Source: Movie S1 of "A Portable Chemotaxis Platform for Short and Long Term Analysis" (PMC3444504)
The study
The authors build a portable microfluidic gradient generator driven by two small osmotic pumps (5 µL/hr each) instead of external pumps, and test it for filming cell migration in a chemical gradient.

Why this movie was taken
It is the short-term live-imaging test. Primary human bone marrow mesenchymal stem cells were seeded on fibronectin-coated glass in the migration channel (made 900 µm wide, 40 µm high), left 6 hours to attach, then exposed to a linear 0 to 100 ng/mL gradient of the growth factor PDGF-BB in medium with serum. The high-concentration side is at the top of the image, the low side at the bottom; fluid flows along the channel, perpendicular to the gradient. Single panel, greyscale transmitted-light view. Coloured numbers (1 to 12 here) mark individual tracked cells, and lines of the same colour show their paths so far. The caption says 24 hours; images were taken every 15 min, but the file has only 32 frames, so the interval between frames is uncertain. No clock or scale bar is visible.

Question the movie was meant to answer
How do individual cells move over a day in this gradient, and does their movement depend on where in the channel they start?

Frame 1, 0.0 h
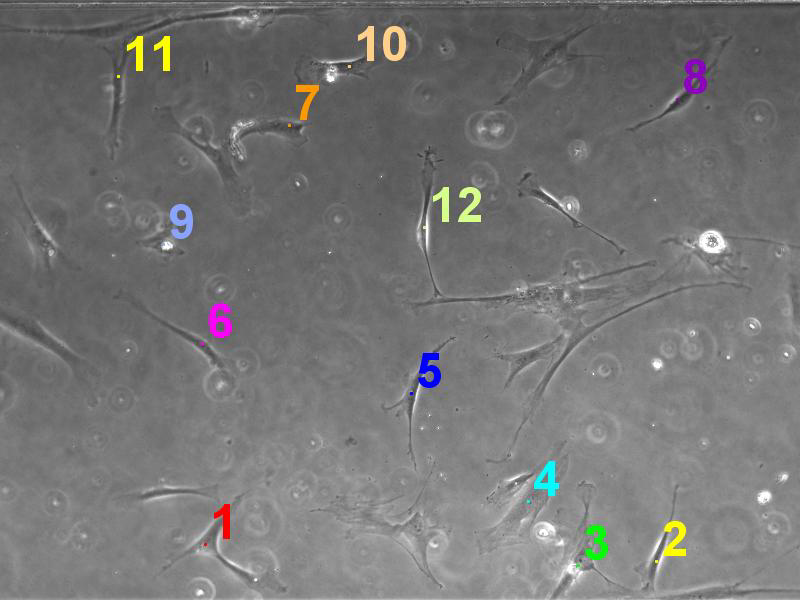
These human mesenchymal stem cells crawl by gripping fibronectin through integrins, pushing out an actin-rich front and pulling the rear in with myosin. PDGF-BB binds their PDGF receptors; in fibroblasts this signals through PI3K, which promotes actin assembly, and through PLC and PKC, which chemotaxis to PDGF requires [PMC7164671], and uneven receptor occupancy across a cell can bias where its front forms. Position could matter because, in a linear gradient, the fractional difference in PDGF across a cell is greatest on the low side, while receptors on the high side may approach saturation; models of that pathway predict an upper limit of receptor activation in shallow gradients [PMC7164671]. Serum and flow along the channel could also stimulate or bias movement, so displacement alone would not prove chemotaxis.

The cells have already attached and spread: most are long spindles or branched shapes, sparse enough to have open substrate around them, though some touch. Their long axes point many ways, so the population shows no shared alignment with the gradient. Cell 7 has a broad, thin end away from a bright, crumpled structure that lies between it and a branched neighbour, so which of them it belongs to is unclear. Cell 1 is continuous with a thin body stretching toward the low-PDGF wall. Cell 12 has a ragged, spiky tip facing the PDGF-rich side and a thin process reaching a neighbour. Cell 9 is compact and bright, so probably thicker and less spread. The tracks have not begun, so direction of travel is still unknown.

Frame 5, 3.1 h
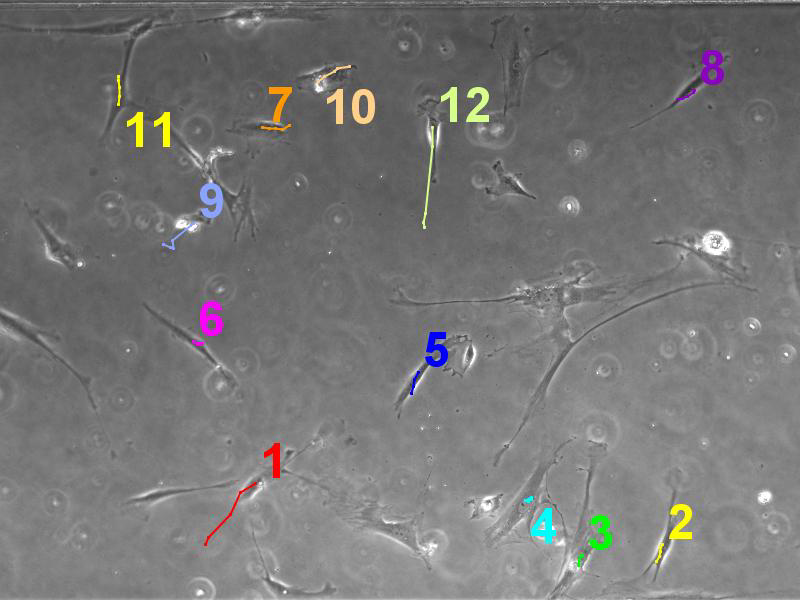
Cell 12 completes an elongate-and-release crawling cycle. Its front advances gradually toward the PDGF-rich side while its tail lets go of the neighbour and shortens; by 1.5 h the body is bright and rounded at the rear, then by 2.3 h it has shot up behind the front. Rear adhesions probably resisted myosin pulling until they released, so the jump mostly reflects stored tension rather than faster protrusion. By 3.1 h the front is broader and ruffled, and a thin process has begun to lengthen again behind it.

Cell 1 tears free of its partner. As it climbs obliquely, the bridge to the body on its downgradient side thins to a thread by 2.3 h and is cut by 3.1 h, so the cell probably had to break this link to travel.

Cell 12's path crosses the flow, arguing against simple drift, though it was already polarized this way. Cell 5 shifts slightly upgradient as its tail retracts, and a small cell that has left the large spread cell arrives beside it. Cell 7 separates from the neighbour that keeps the crumpled structure. Cell 9 starts late, while 10 and 11 move downgradient. Low-side cells 2, 3 and 4 barely travel while cell 1 does, so starting position does not yet predict movement.

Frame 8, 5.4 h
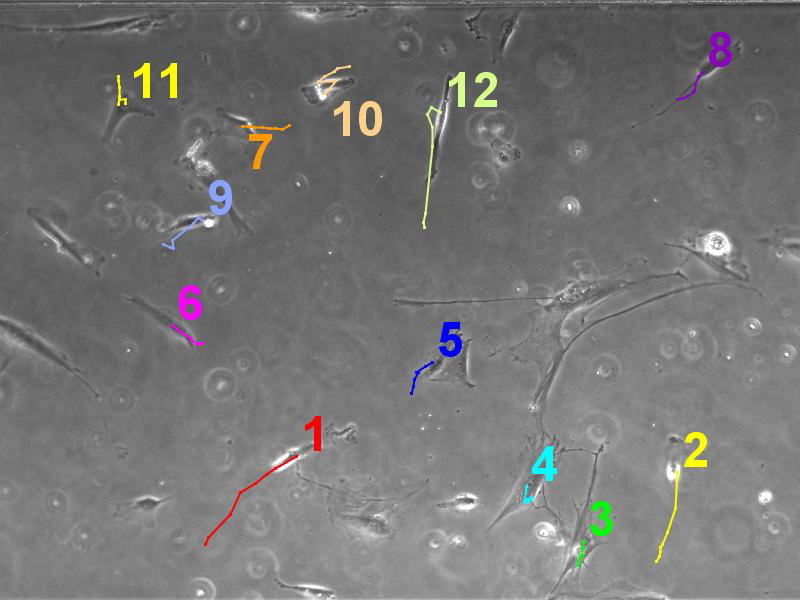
Cell 2 now runs the elongate-and-release cycle that cell 12 showed earlier, this time on the PDGF-poor side. Its front was already extended upgradient at 3.1 h; its tail then shortens and its body, bright and probably thickened by contraction, moves up behind the front by 4.6 to 5.4 h. Its earlier near-standstill was therefore a loading phase, not proof that low-side cells are unresponsive, though 3 and 4 still shift little. From 3.9 h a thin strand joins cell 3's upgradient tip to cell 4.

Cell 12 stalls as its ruffled front narrows and its opposite process, longer by 3.9 h than at 3.1 h, stays extended downgradient. It is now a spindle with two opposing ends, so proximity to the PDGF-rich side does not ensure steady advance. Cell 11 loses its upgradient process and stays nearly in place, while cell 10 zigzags. Cell 5 meets the small cell that left the large spread cell: the two touch by 3.9 h, then overlap so closely that they form one triangular sheet with two dark bodies.

Cells 1, 5 and 8 climb obliquely one way along the channel, while 6 climbs the opposite way and 7 moves mainly along it. These opposing components argue against flow simply pushing them; each cell's existing axis probably guides its path.

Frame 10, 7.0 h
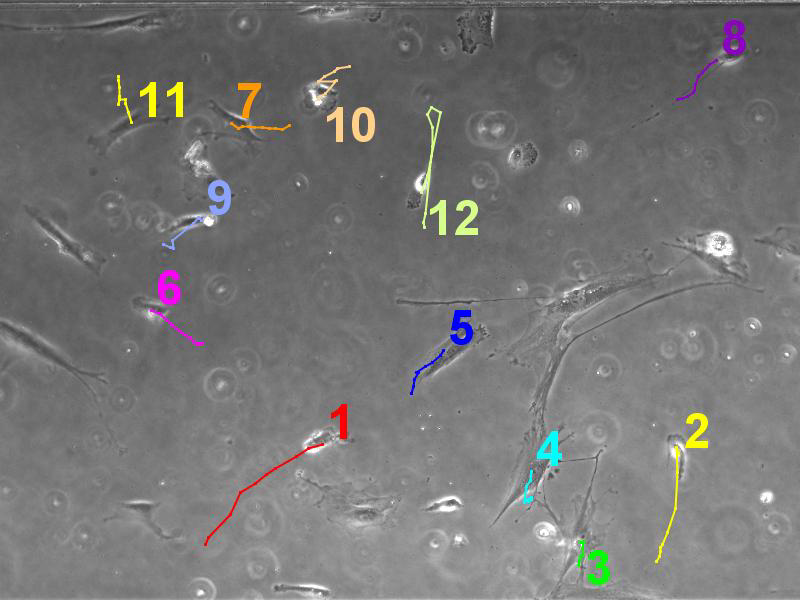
Cell 12 reverses polarity and loses much of its upgradient gain. Its long spindle collapses by 6.2 h: the PDGF-facing end withdraws and the bright, rounded body snaps toward a ruffled front on the downgradient side, where it remains at 7.0 h. Its two ends were therefore probably pulling against each other at 5.4 h until the upgradient adhesions released. PDGF receptors near saturation could weaken directional bias here, but spontaneous repolarization fits equally well.

Other cells persist upgradient. Cell 1 extends its front, then shortens behind it; cells 6 and 8 also compact as their tails retract. Cell 5 and its companion swing into line: two parallel spindle bodies lie side by side at 6.2 h, then overlap as one oblique spindle with a ruffled upgradient front by 7.0 h. Contact has not driven them apart, and from here the track may follow a pair rather than one cell.

Cell 11 moves downgradient and turns along the channel, while 9 and 10 barely travel. Low-side cell 2 reaches a compact stage, then extends a process downgradient, possibly an early reversal. Cells 3 and 4 remain spread with little net movement.

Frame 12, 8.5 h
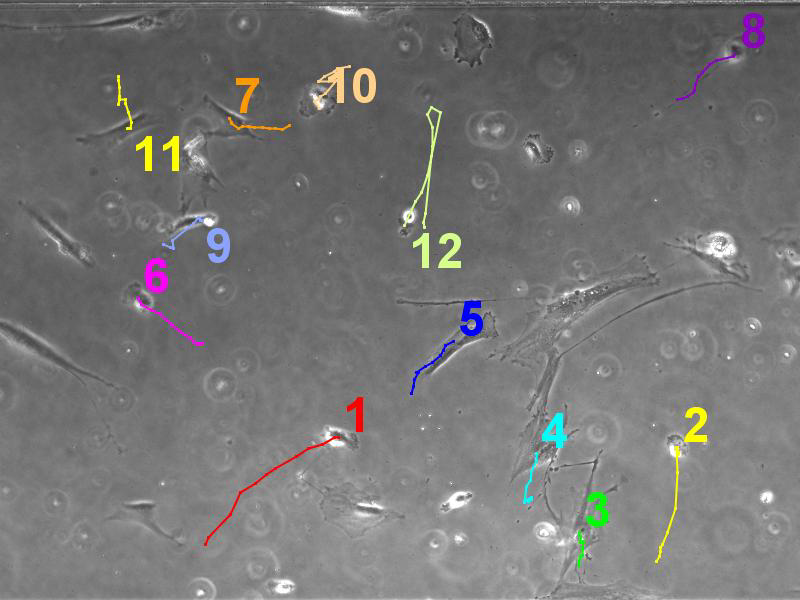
Cell 12 sustains its reversal, so the repolarization was not just elastic recoil. Its ruffled front keeps leading downgradient and the bright, rounded body follows, returning it almost to its starting level: a long journey with little net upgradient gain.

On the PDGF-poor side, cell 4 finally advances. Its long downgradient tail still holds at 7.7 h but has shortened greatly by 8.5 h, as the body shifts upgradient. Tail adhesion was probably limiting its travel. Cell 3 creeps the same way. Cell 2 loses its downgradient process and becomes compact, so my suggested reversal did not develop; the process was probably a retracting rear or a failed protrusion.

Cell 5 fans out its upgradient front, while cells 1 and 6 continue obliquely and cell 8 turns more along the channel. Cell 11 elongates along the channel with little displacement, and 9 stays nearly put. Low-side cells now look more consistently upgradient than several high-side cells, as a steeper relative gradient could produce, but the sample is small and cell 8 climbed too.

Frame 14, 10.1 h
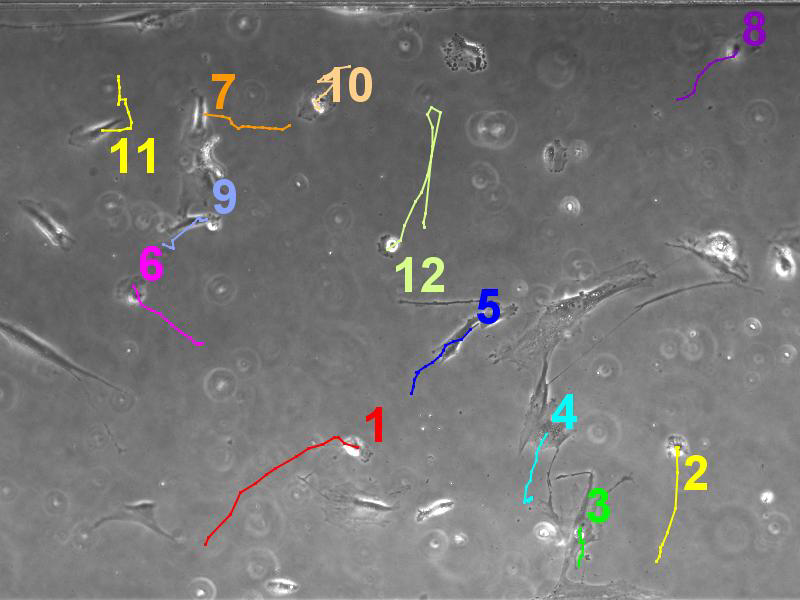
Cell 7 swings its body axis by about a quarter turn after meeting a neighbour. It withdraws its trailing process by 9.3 h as its front touches the bright, crumpled cell, then by 10.1 h is a narrow, bright-edged spindle lying along the gradient. Contact probably suppressed protrusion there and favoured another axis, though coincidental repolarization is possible.

Cell 12 passes below its starting level, so its net movement is now downgradient. Its ruffled front shifts from the downgradient side of the rounded body toward one side, and the path bends with it: the front is steering. Cell 11 also turns along the channel, shortening as its rear withdraws.

On the low side, cell 1 bends slightly downgradient and cell 2 stalls, while cell 4 keeps climbing and 3 barely shifts. This weakens the low-side consistency I suggested at 8.5 h. Cell 5's fanned front narrows as its tail follows upgradient. Beside cell 4, an unnumbered cell's long process recoils, leaving a thin strand, probably a retraction fibre.

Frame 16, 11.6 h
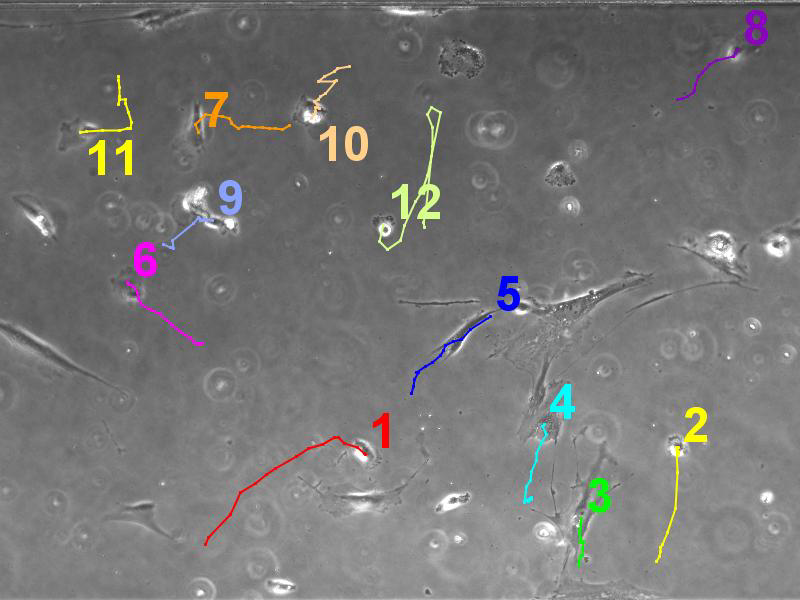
Cell 12 turns a second time, now back upgradient, but by steering rather than by collapsing a spindle. Its ruffled front moves from the side of the rounded body at 10.8 h to the PDGF-facing side by 11.6 h, and its path hooks into a U-turn. Protrusive activity, probably Rac-driven actin assembly, seems to have migrated around the edge. A PDGF bias could favour this return, but ordinary wandering could produce the same loop.

The crumpled neighbour between 7 and 9 contracts sharply after 10.8 h: its bright mass recoils downgradient to cell 9 and its spread sheet disappears, probably as adhesions release. This opens space behind it, and cell 7 sends a faint, broad protrusion that way, consistent with relief from contact inhibition.

Cell 5 and its companion draw apart. By 11.6 h the leading body has reached the large spread cell and only a thin tether joins it to the trailing body, which carries the track; which one began as cell 5 is uncertain. Cell 11 rounds, then fans out a front along the channel. Cell 10 moves downgradient as its body thickens. On the low side, cell 3 extends a broad upgradient lobe while its body barely follows; 4 creeps upgradient, 1 drifts downgradient and 2 stays stalled.

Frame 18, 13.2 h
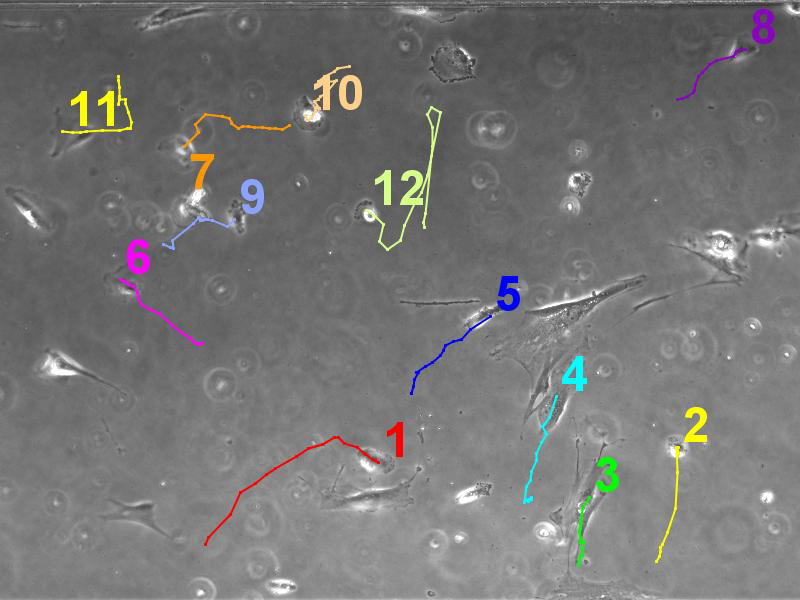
Cell 9 frees itself from its crumpled neighbour and crawls away along the channel. It is a separate, spiky body by 12.4 h, then flattens with ruffled edges by 13.2 h, while the bright mass stays behind. Contact inhibition could favour this direction, but adhesion release alone might suffice.

Cell 7's spindle collapses to a bright, rounded body at its downgradient end by 12.4 h, then re-spreads with a ruffled lobe along the channel. Contraction probably erased the old axis and let a new front form. Downgradient of cell 6, an unnumbered spindle also snaps short after 12.4 h, its upgradient end withdrawing.

Cell 12 climbs, then veers along the channel as its ruffle shifts sideways, so its return is not a straight run up PDGF. The tether behind cell 5's companion breaks by 12.4 h: the trailing body, still numbered 5, compacts and stops, while the leading body flattens along the large cell's upgradient edge as a bright spindle. Contact with these two probably holds cell 5 up.

On the low side, cell 3's body now follows its lobe and 4 climbs, but 1 descends and 2 stays stalled: nearby cells still respond differently.

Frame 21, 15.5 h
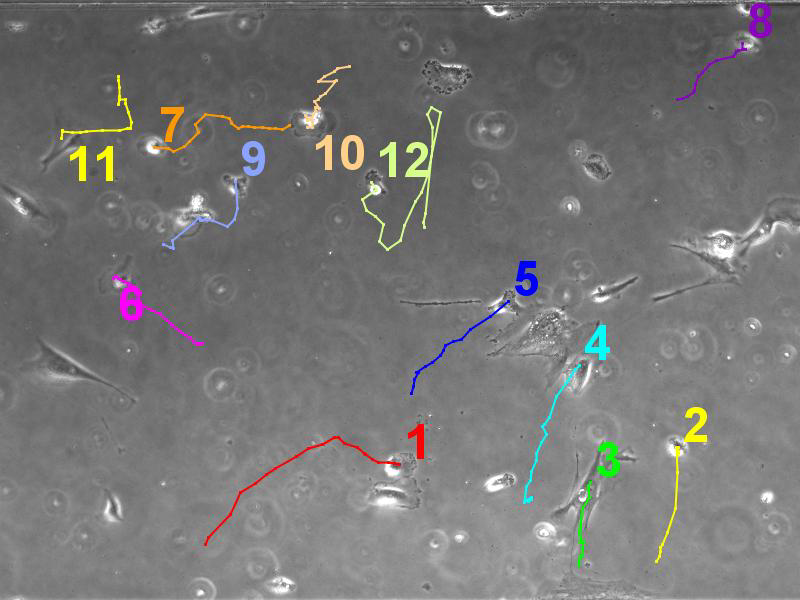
The bright spindle along the large spread cell's upgradient edge breaks away between 14.7 and 15.5 h, and the sheet left behind is smaller. This spindle is probably the cell that led the pair with cell 5 and settled on the edge by 12.4 h, so it was a passing cell rather than part of the large one; contractile tension probably broke their contact. Cell 5, held up until 14.7 h, advances again in the same interval, which supports contact as the obstacle.

Cell 9 turns from moving along the channel to climbing toward PDGF. It elongates along the gradient by 13.9 h, then draws its body up behind a ruffled front. Cell 12 also climbs again as its ruffle swings back upgradient, while 7 keeps following its lobe along the channel. Cell 10 ruffles around much of its edge without travelling, so protrusion without one dominant front yields little displacement.

On the low side, 4 climbs obliquely, 3 creeps upgradient, 1 straightens along the channel and 2 remains stalled. Starting position still does not predict movement well.

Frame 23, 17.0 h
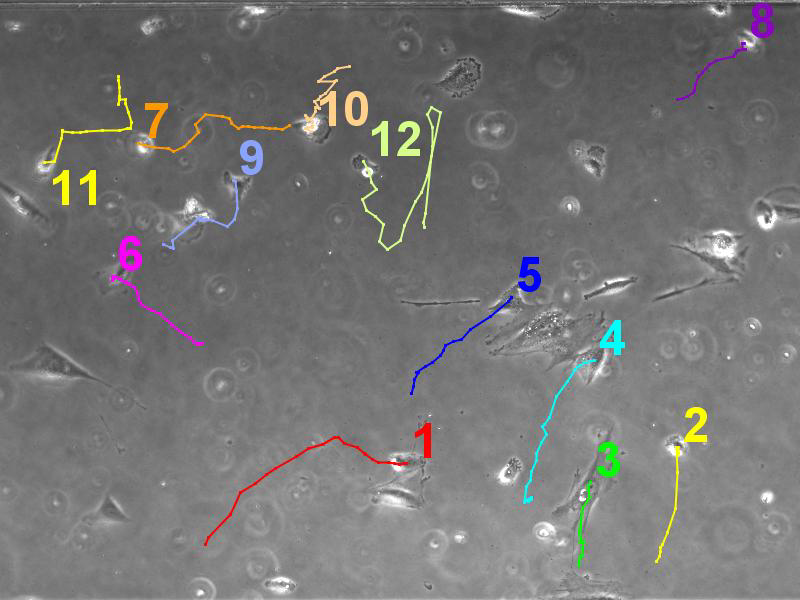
Cell 11 makes another elongate-and-release step, this time downgradient. Its spindle already reached that way at 15.5 h; by 16.3 h the rear has let go and the body has gathered, bright and rounded, at the leading end, then it lengthens again and edges along the channel. Near the high-PDGF side, then, the cell follows its existing polarity even when this leads away from PDGF. Cell 12 instead keeps climbing in a zigzag behind its ruffle.

Cell 4 turns from climbing to moving along the channel beside the large spread cell, probably because contact blocks protrusion ahead; cell 5 gains little there. The spindle freed earlier compacts by 16.3 h, then re-extends, so this contraction was reversible. Further along the channel from it, a long bright cell separates from its branched neighbour by 17.0 h and rounds up, again consistent with tension breaking a contact.

Cell 9's climb pauses as its front widens. Cell 1 flattens with little travel, and 2 and 3 stay nearly put, so the low side shows no collective upgradient response now.

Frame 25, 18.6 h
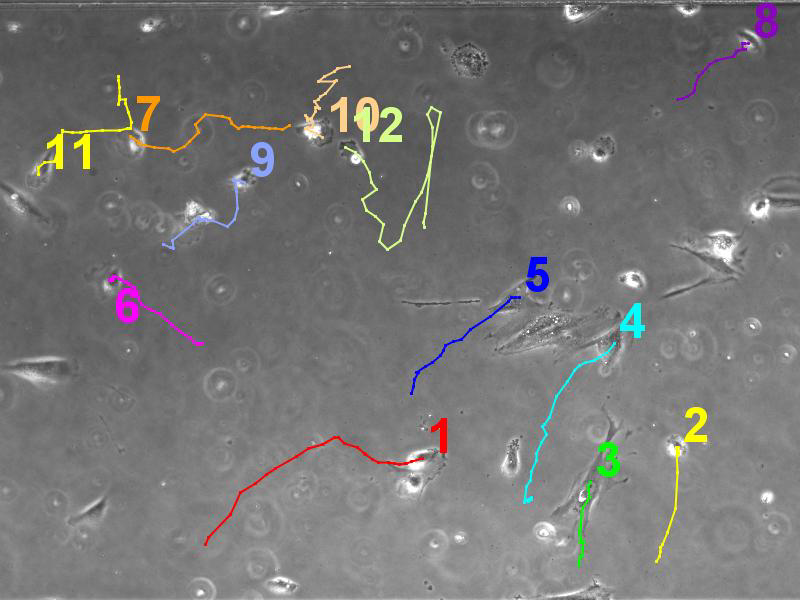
Contraction now dominates several cells, and only some of them travel as a result. The spindle freed from the large spread cell collapses into a bright, rounded body by 17.8 h and is still compact at 18.6 h. It contracted and re-extended once before, so this is probably another contractile cycle, although rounding for division cannot be excluded. Downgradient of cell 6, an unnumbered triangular cell pulls in its long downgradient tail by 17.8 h and becomes a blunt spindle along the channel, leaving only faint traces where the tail lay. Cell 1's neighbour also gathers into a bright body.

Cell 4 resumes an oblique climb past the large spread cell, so contact deflected it rather than stopping it. Cell 12 keeps climbing behind its ruffle and nears cell 10. Cell 9 compacts by 18.6 h, with its ruffled edge now facing along the channel, ending its upgradient polarity for now. Cell 6 thickens without advancing.

Low-side cell 3 extends a branched process upgradient while its body stays put, and 2 remains stalled: protrusion toward PDGF alone does not ensure travel.

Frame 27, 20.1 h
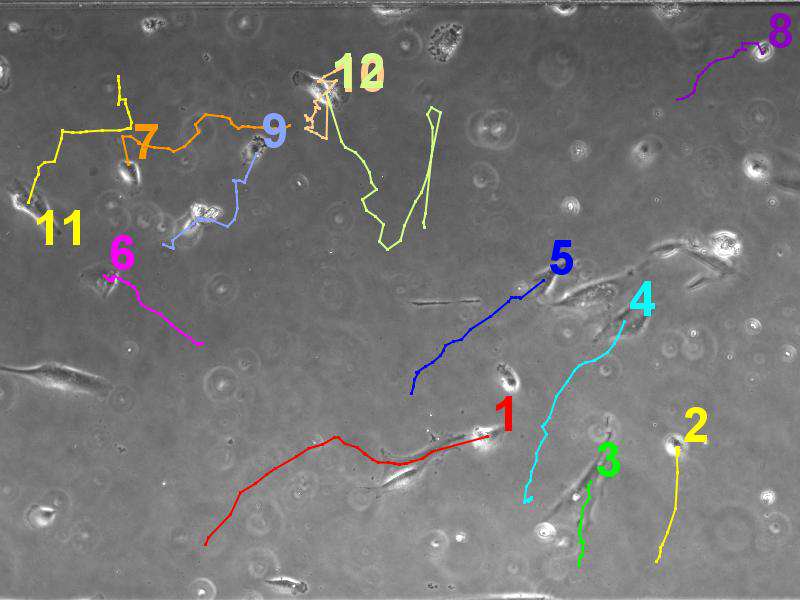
Several cells relocate sharply after 19.4 h, having barely moved before it. Because unrelated cells do so together, a longer recording gap is more likely than a coordinated burst, so speeds here are unreliable.

Cells 10 and 12 end up in contact, further toward PDGF. Adhesion, one cell following the other, or separate climbs could explain this, and their overlap makes their identities uncertain. Cell 1 gathers into a bright body ahead of a thin tail reaching its neighbour, itself re-extended as a spindle: both were probably pulling apart while still joined.

The large spread cell narrows into a spindle, and cell 5 advances beside it, again consistent with contact relief. The rounded cell nearby is replaced by an arched process; if the same cell, it re-spread, favouring a contractile cycle over division.

Cell 9 climbs again behind a restored ruffle and 4 continues obliquely, but 7 and 11 descend. Cell 3's upgradient front sheds its side branches, leaving mainly one long process toward PDGF while the body barely moves; cell 2 remains stalled. Neighbours on both sides still differ.

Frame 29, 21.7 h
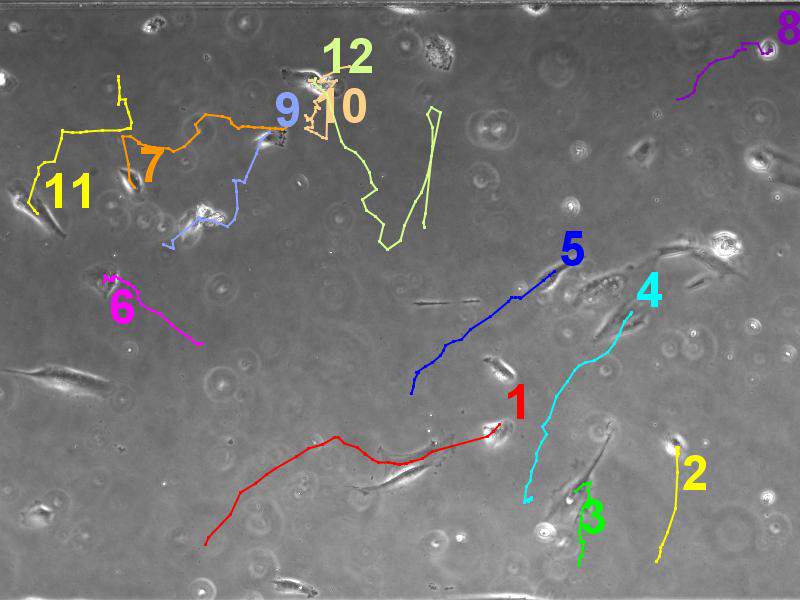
Cell 9 steers off its upgradient climb. Its ruffled front slides around the body after 20.1 h and by 21.7 h faces along the channel, toward cells 10 and 12, with the bright rear trailing. As in cell 12's earlier U-turn, protrusive activity probably migrated around the edge. Cells 10 and 12 remain in contact but stretch out along the channel and barely climb.

Cell 1's tail no longer reaches its neighbour; its body re-spreads by 21.7 h and nudges upgradient, which fits tension breaking their link. The large cell draws in both ends, separating from the arched process, and cell 5 edges forward beside it. Cell 11 lengthens downgradient, 7 descends slightly, and 2 and 6 stay nearly put.

Cell 3 keeps one long, straight process reaching upgradient from its tapered end. Its body has shifted only sideways, so this may be another loading phase like cell 2's.

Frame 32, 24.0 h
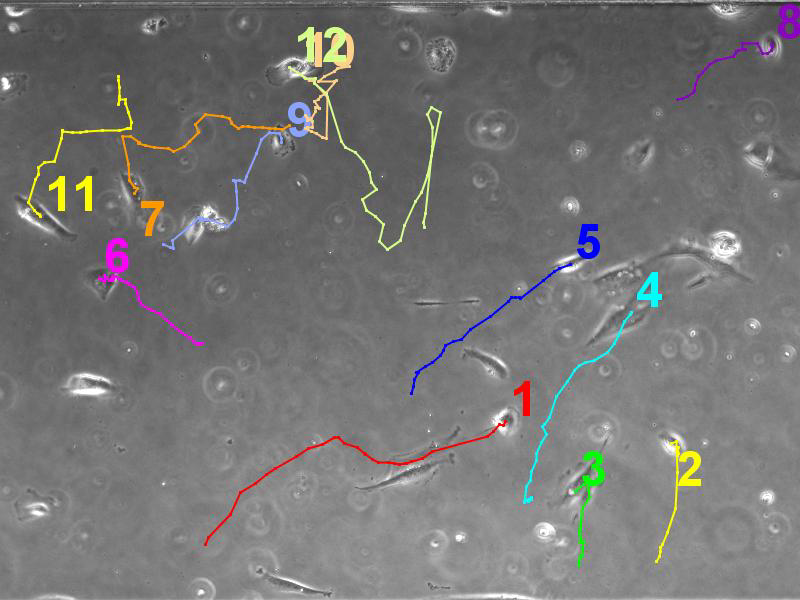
An unnumbered spindle downgradient of cell 6 gives the clearest contraction: its long tail lets go by 22.5 h and recoils toward the opposite end, and the body gathers, bright and thick, by 24.0 h. The far end barely advances, so this is mainly contraction of a stretched cell. Elsewhere, a spindle by the low-PDGF wall re-extends.

Cell 9's ruffled front slides to its downgradient side, and its path hooks that way. The joined 10 and 12 edge along the channel and slightly upgradient, cell 5 creeps forward, and most others hold. The tip of cell 3's long process stays in place, but its body does not follow before the end, so whether this was loading is unresolved.

Over the day, nine of twelve tracks end clearly nearer PDGF, including all six from the lower half; cell 10 ends about level with its start, and 7 and 11, which started high, end lower. That suits a PDGF bias, stronger where relative gradient is steeper, but the sample is small, identities of 10 and 12 are uncertain, and no gradient-free control is shown.

